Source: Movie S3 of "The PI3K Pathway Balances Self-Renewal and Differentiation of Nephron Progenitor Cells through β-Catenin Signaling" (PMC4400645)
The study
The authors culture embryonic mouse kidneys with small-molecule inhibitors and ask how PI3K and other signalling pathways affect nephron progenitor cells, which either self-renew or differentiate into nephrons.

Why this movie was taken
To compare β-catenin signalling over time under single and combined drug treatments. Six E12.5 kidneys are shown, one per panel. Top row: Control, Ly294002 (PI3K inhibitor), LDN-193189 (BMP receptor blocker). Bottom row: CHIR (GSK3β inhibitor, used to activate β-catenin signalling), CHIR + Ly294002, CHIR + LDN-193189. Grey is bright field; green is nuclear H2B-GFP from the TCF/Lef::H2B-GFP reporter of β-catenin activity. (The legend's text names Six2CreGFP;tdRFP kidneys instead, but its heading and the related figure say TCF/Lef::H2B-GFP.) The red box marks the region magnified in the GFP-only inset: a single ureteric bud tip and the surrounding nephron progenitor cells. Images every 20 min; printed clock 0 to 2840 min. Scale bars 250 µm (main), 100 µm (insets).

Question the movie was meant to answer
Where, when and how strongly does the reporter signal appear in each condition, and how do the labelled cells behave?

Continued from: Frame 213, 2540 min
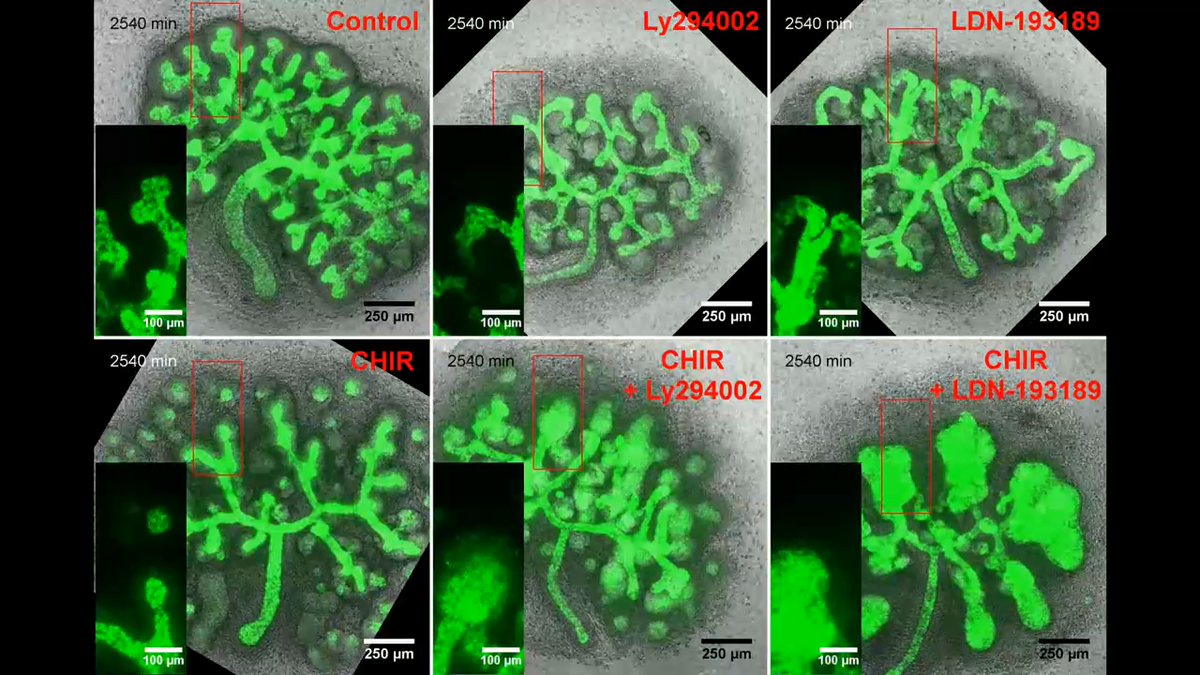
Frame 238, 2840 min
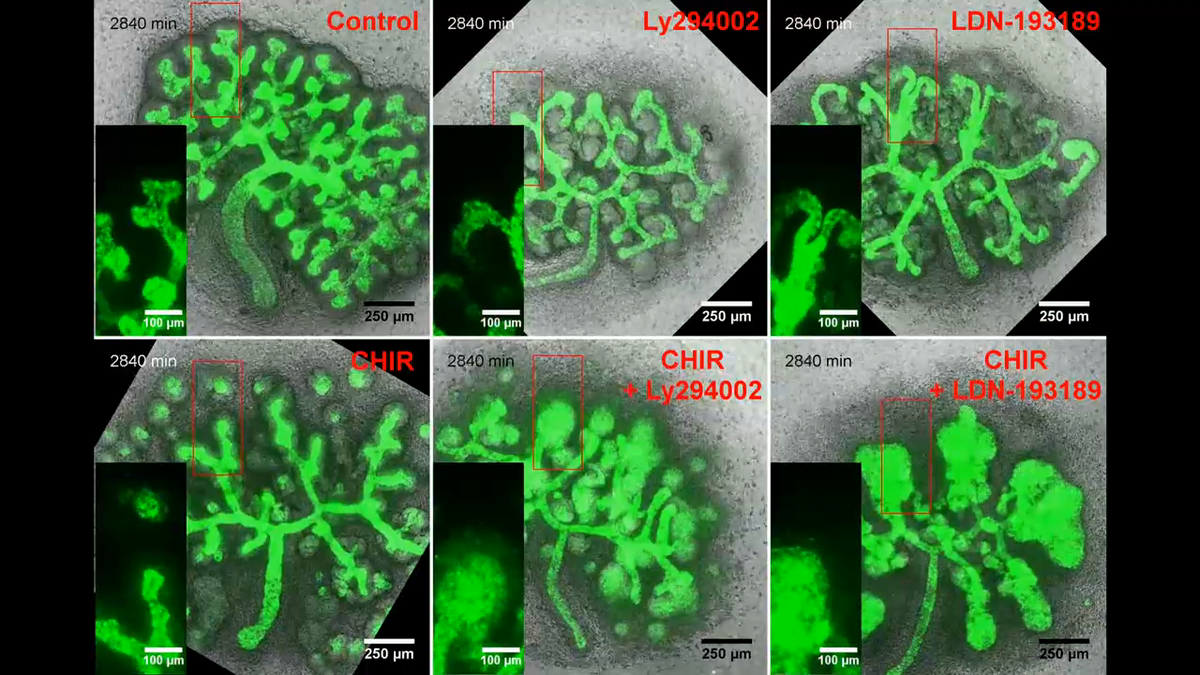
The β-catenin response is now consolidating rather than spreading to new tissue. With CHIR alone, the number of labelled peripheral aggregates holds at about 19 while their labelled area grows by more than half. The detached aggregate in the inset enlarges from a compact disc into a broader, less regular cluster with dimmer cells at its edge; its grainy middle stays brightest, so no lumen is evident, and nothing here shows epithelialisation. Other aggregates often keep a labelled part within a paler rim, supporting mixed TCF/Lef output among their cells.

With Ly294002 added, the boxed cap fills out and neighbouring clumps become fuller, rounded masses, still mostly around the tips. CHIR + LDN-193189 gains little area, but its masses look more lobed and grainy, and small labelled bodies now stand out along the inner branches, perhaps because cells are rearranging into separate aggregates or reporter levels differ between them.

Without CHIR, the boxed control tip broadens into a T as branching continues, and reporter outside the bud is limited to weak, patchy label in nephron-like bodies. PI3K or BMP receptor inhibition thus seems to strengthen the progenitors' response to stabilised β-catenin and keep it near the bud, without producing such masses alone; cell identity and replicate kidneys would be needed to confirm this.

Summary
The ureteric bud branches in response to signals from nephron progenitors, and its Wnt9b acts back on them through β-catenin. CHIR should stabilise β-catenin without needing more Wnt. At 0 and 380 min, the TCF/Lef reporter is confined to the bud epithelium in all six kidneys. Under CHIR the mesenchyme reorganises before it lights up: pale bodies, probably condensing progenitors, appear from about 740 min, earliest with LDN-193189, with only a faint reporter tint around 1100 min. By 1460 min, the control tree has branched extensively, while CHIR-treated trees carry fewer branches amid these aggregates. With BMP receptors also blocked, detached aggregates gain signal from about 1340 min, and bright masses surround the tips, nearing a plateau by 2180 min. Adding Ly294002 gives a slower response in tip caps and nearby clumps that is still rising at the end. With CHIR alone, separate aggregates stay faint until about 2000 min, then about 19 become labelled, often only partly, by 2540 min. Without CHIR, no masses form. Bodies in the branch crooks, probably early nephrons, show weak, patchy reporter, clearest with LDN-193189 from about 1100 min.

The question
Largely answered for where and when, less for how strongly. The frames at 0 and 380 min show bud-only signal, and those at 1460, 2180 and 2840 min separate the treatments. The mesenchymal response is earliest and strongest with CHIR + LDN-193189, intermediate with CHIR + Ly294002, and weakest with CHIR alone; neither inhibitor alone produces more than patchy label in nephron-like bodies. Labelled cells form tip-associated masses under the combinations, although CHIR + Ly294002 also has separate clumps, but mainly detached aggregates under CHIR. Similar cultures of this reporter showed very high activity throughout the ectopic and tree-bound nephrons formed with CHIR + LDN-193189, and a positive effect with different dynamics for CHIR + Ly294002 (PMC4337611). In this movie, progenitor identity, individual cell behaviour and nephron formation are not resolved. Near-saturation, stable H2B-GFP and one kidney per condition limit comparisons of strength and timing, and the reporter cannot distinguish continuing transcription from retained protein.

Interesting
1. The ureter stalk widens in control (about 50 to 90 µm) and CHIR (about 65 to 100 µm), but much less in the four kidneys given Ly294002 or LDN-193189. This could reflect growth, fluid distension or flattening that needs PI3K or BMP input. Confidence is moderate: each condition has one kidney here, although another control and Ly294002 pair from this study looks similar. Measure diameter, lumen and EdU incorporation in replicates.

2. Ly294002 and LDN-193189 tips become thin and hooked around reporter-poor bodies, while control tips keep forming short T-shaped ends. Progenitors may be differentiating faster than they renew, weakening branching cues; in this study's Six2 movie, Ly294002 caps thin and vanish while control caps persist. The drugs may also act on the bud directly. The shapes are clear, the cause uncertain, especially for LDN-193189. Stain for Six2, Lhx1 and Ret activity, and restrict pathway loss to bud or progenitors.

3. CHIR aggregates are labelled unevenly: the boxed signal starts at one side of a larger pale body and grows as a bright cluster with dimmer neighbours. Cells may differ in β-catenin output, perhaps as the first sign of a nephron axis, since early nephrons normally have most reporter at the end joining the bud (PMC4337611). Confidence in the unevenness is good, in an axis low. Image confocally with Jag1, E-cadherin and Six2, and use a destabilised reporter to track current activity.

